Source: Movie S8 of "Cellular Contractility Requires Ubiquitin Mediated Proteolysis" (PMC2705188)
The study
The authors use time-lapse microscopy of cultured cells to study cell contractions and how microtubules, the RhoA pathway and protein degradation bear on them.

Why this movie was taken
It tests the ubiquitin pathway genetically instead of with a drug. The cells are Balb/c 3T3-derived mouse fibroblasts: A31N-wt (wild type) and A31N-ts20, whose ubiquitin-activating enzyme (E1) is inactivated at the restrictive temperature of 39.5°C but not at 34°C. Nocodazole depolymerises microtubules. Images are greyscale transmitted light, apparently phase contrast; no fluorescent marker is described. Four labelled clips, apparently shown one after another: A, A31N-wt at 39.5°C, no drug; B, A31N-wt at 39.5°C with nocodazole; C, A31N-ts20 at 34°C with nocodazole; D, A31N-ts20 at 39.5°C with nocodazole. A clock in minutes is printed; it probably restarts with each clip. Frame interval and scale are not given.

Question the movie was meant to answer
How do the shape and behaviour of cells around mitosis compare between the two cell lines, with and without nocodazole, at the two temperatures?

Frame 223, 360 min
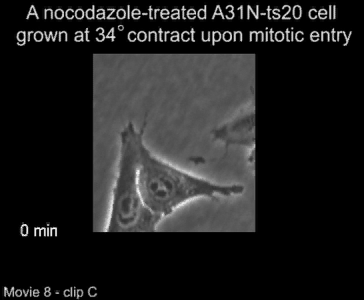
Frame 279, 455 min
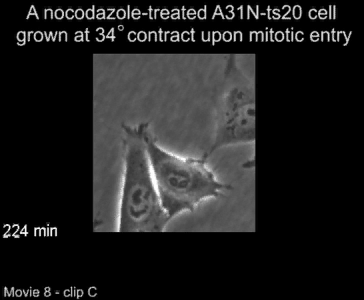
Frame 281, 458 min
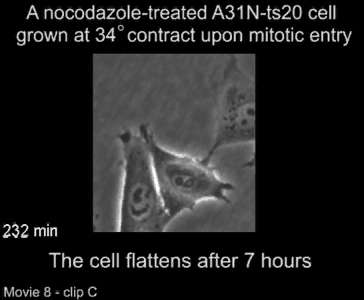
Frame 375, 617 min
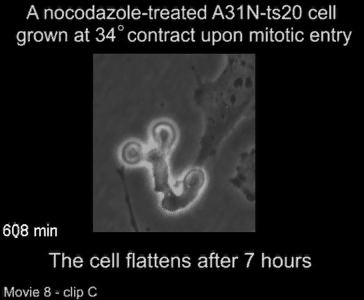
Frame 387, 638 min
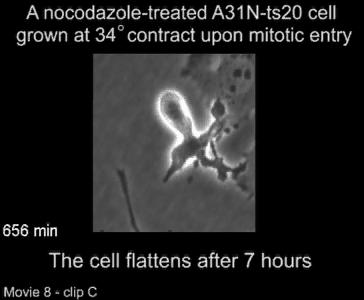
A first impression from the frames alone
Rounding and lobing are separated by about two and a half to three hours, despite the caption 'contract upon mitotic entry'. Frames: the cell rounds at 256-280 min, stays compact through 424 min and first bulges at 432-440 min. The wild-type cell in clip B was lobing within about 30 min of rounding. Inference: rounding and lobing may be separate steps, with lobing needing something that accumulates or is removed slowly in mitosis. Partly weakened E1 at 34°C would then give an intermediate phenotype. Cool temperature or cell-to-cell variation are alternatives. The arrested clip D cell could be a longer version of the same quiet phase.

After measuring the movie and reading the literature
Drug-arrested cells stay quiet before contracting
In five of the six filmed cells whose wait could be timed, a cell entering division without microtubules sat as a quiet ball for about 40 minutes to almost three hours before it bulged, and three of those timed at 40 to 100 minutes had a normal ubiquitin system, so the mutant's long wait at 34°C does not show that its enzyme is weak.

The test that would decide this, wild-type and ts20 cells both at 34°C in nocodazole, is not in the movies. What follows rests on six timed cells.

When microtubules are dissolved, a dividing fibroblast rounds up and then throws out violent lobes. The paper treats these as one event, 'upon mitotic entry'. The first reader saw them far apart in the ts20 cell at 34°C, and that is correct. Its nucleus fades at about 256-264 min, it is a ball by about 288-304, and it first bulges at 432-440. It is not wholly still: it becomes briefly oval at 360-368. The wild-type cell in clip B, at 39.5°C, is round at 72 min, indented at 88 and lobed by 96-104. No frames repeat within clips.

Rounding and lobing are separable in five of the six cells. Three of four cells with a normal ubiquitin system also wait: one NIH3T3 cell about 40-60 min, another about 100 min, and a wild-type E36 cell at 39.5°C at least an hour. The fourth, clip B, waits only 16-32 min and is the exception.

The reader's explanation, that weak E1 at 34°C gives an intermediate phenotype, is not supported, though not excluded. The E36-ts41 cell at 34°C, with a neddylation lesion, furrows about as late, although it elongates and relaxes once around 92-104 min. Both long-lag cells are mutants at 34°C, so genotype and temperature cannot be separated. The paper's blot shows wild-type-like phospho-myosin in ts20 at 34°C, but in bulk suspended cells. Temperature, variation between cells and lines, or release from a neighbour that draws away just before clip C's first bulge would each suffice.

The paper does not time the delay. Table 3 scores furrowing 'for any length of time', the legends say 'immediately', and the '7 hours' of contraction in clip C includes nearly three quiet hours. Fig 2 shows the pause without comment. The nearest opened paper, PMC3763371, makes rounding a RhoA-driven step independent of microtubules; the passages read do not time later lobing, and eight searches found nothing that does.

Seen: a lag, in five of six cells, of variable length. Untested: its cause, its generality, and whether clip D's quiet cell is held in the same phase. What is left is a modest correction to the captions and a variable the study did not score.

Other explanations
1. Weak E1 at 34°C slows removal of the paper's proposed inhibitor. For: E1 loss abolishes lobing and clip C (1 cell) is intermediate between clips B and D. Against: Fig 8B; 90% of 51 ts20 cells contract at 34°C, though that table ignores timing; 3 of 4 normal cells also lag. About 20%.
2. Cool temperature. For: the two longest lags are the two 34°C cells. Against: no wild type at 34°C; the two 39.5°C wild-type cells alone span 16-32 to at least 60-70 min, though in different species. About 30%.
3. Ordinary cell variation or cell-line differences. For: a spread of about 20 to 100 min in 4 normal cells of 3 lines. Against: within one line only two NIH3T3 cells are available (about 50 and 100 min), so within-line spread is barely measured. About 35%.
4. Release from a touching neighbour. For: in clip C the left neighbour draws away by 416-424 min, just before the first bulge. Against: S9C furrows while touching neighbours; S6 stays next to its neighbour when it furrows. About 15%.
5. Splice or display artefact: no repeats within clips, clock continuous. Under 3%.
6. Clip D as an endless quiet phase: compatible, untestable. Evidence that complicates it: an object at the clip D edge seems to bulge at about 912-968 min, cut by the frame, history unknown.

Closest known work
Nearest opened besides the source: PMC3763371 (passages). Ect2, RhoA, ROCK and myosin II drive mitotic rounding in HeLa, and nocodazole does not change its rate. Same: rounding as its own RhoA-driven step without microtubules. Differs: the passages read do not time later lobing.
PMC2705188 (source, opened): same movies, calls onset immediate, does not time it.
PMC4275901 (opened, passages): rounded suspended 3T3 fibroblasts have myosin-driven force and shape fluctuations not changed by nocodazole. Differs: no mitotic entry, minutes scale.
PMC5706962 and PMC6395754 (abstracts only): Cdk1-dependent control of myosin phosphatase MYPT1 and of cortical tension; leads for what could end the pause, not tests.
Left as new: only the lag itself, its spread over six cells, and the correction to 'immediately' and '7 hours'. Eight searches found no paper timing it; older work outside the open collection was not checked.

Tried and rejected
Halo segmentation at a low and a higher threshold: the higher breaks open halo rings, so its low-solidity values are failures, not lobes. S9B and S9C repeated at three thresholds: S9B onset is stable, S9C shows an early reversible elongation. S6 by tubulin intensity: no outline at 588-596 min, and after the cell splits at 700 the outline follows one lobe only, so later low aspect ratios do not mean rounding. S9E (ts41 just shifted to 39.5°C) could have separated temperature from genotype, but the marked cell overlaps a neighbour. S7 and S10 show no mitotic entry. No second ts20 cell at 34°C enters mitosis in clip C. No statistics or Q10: one or two cells per temperature and line.

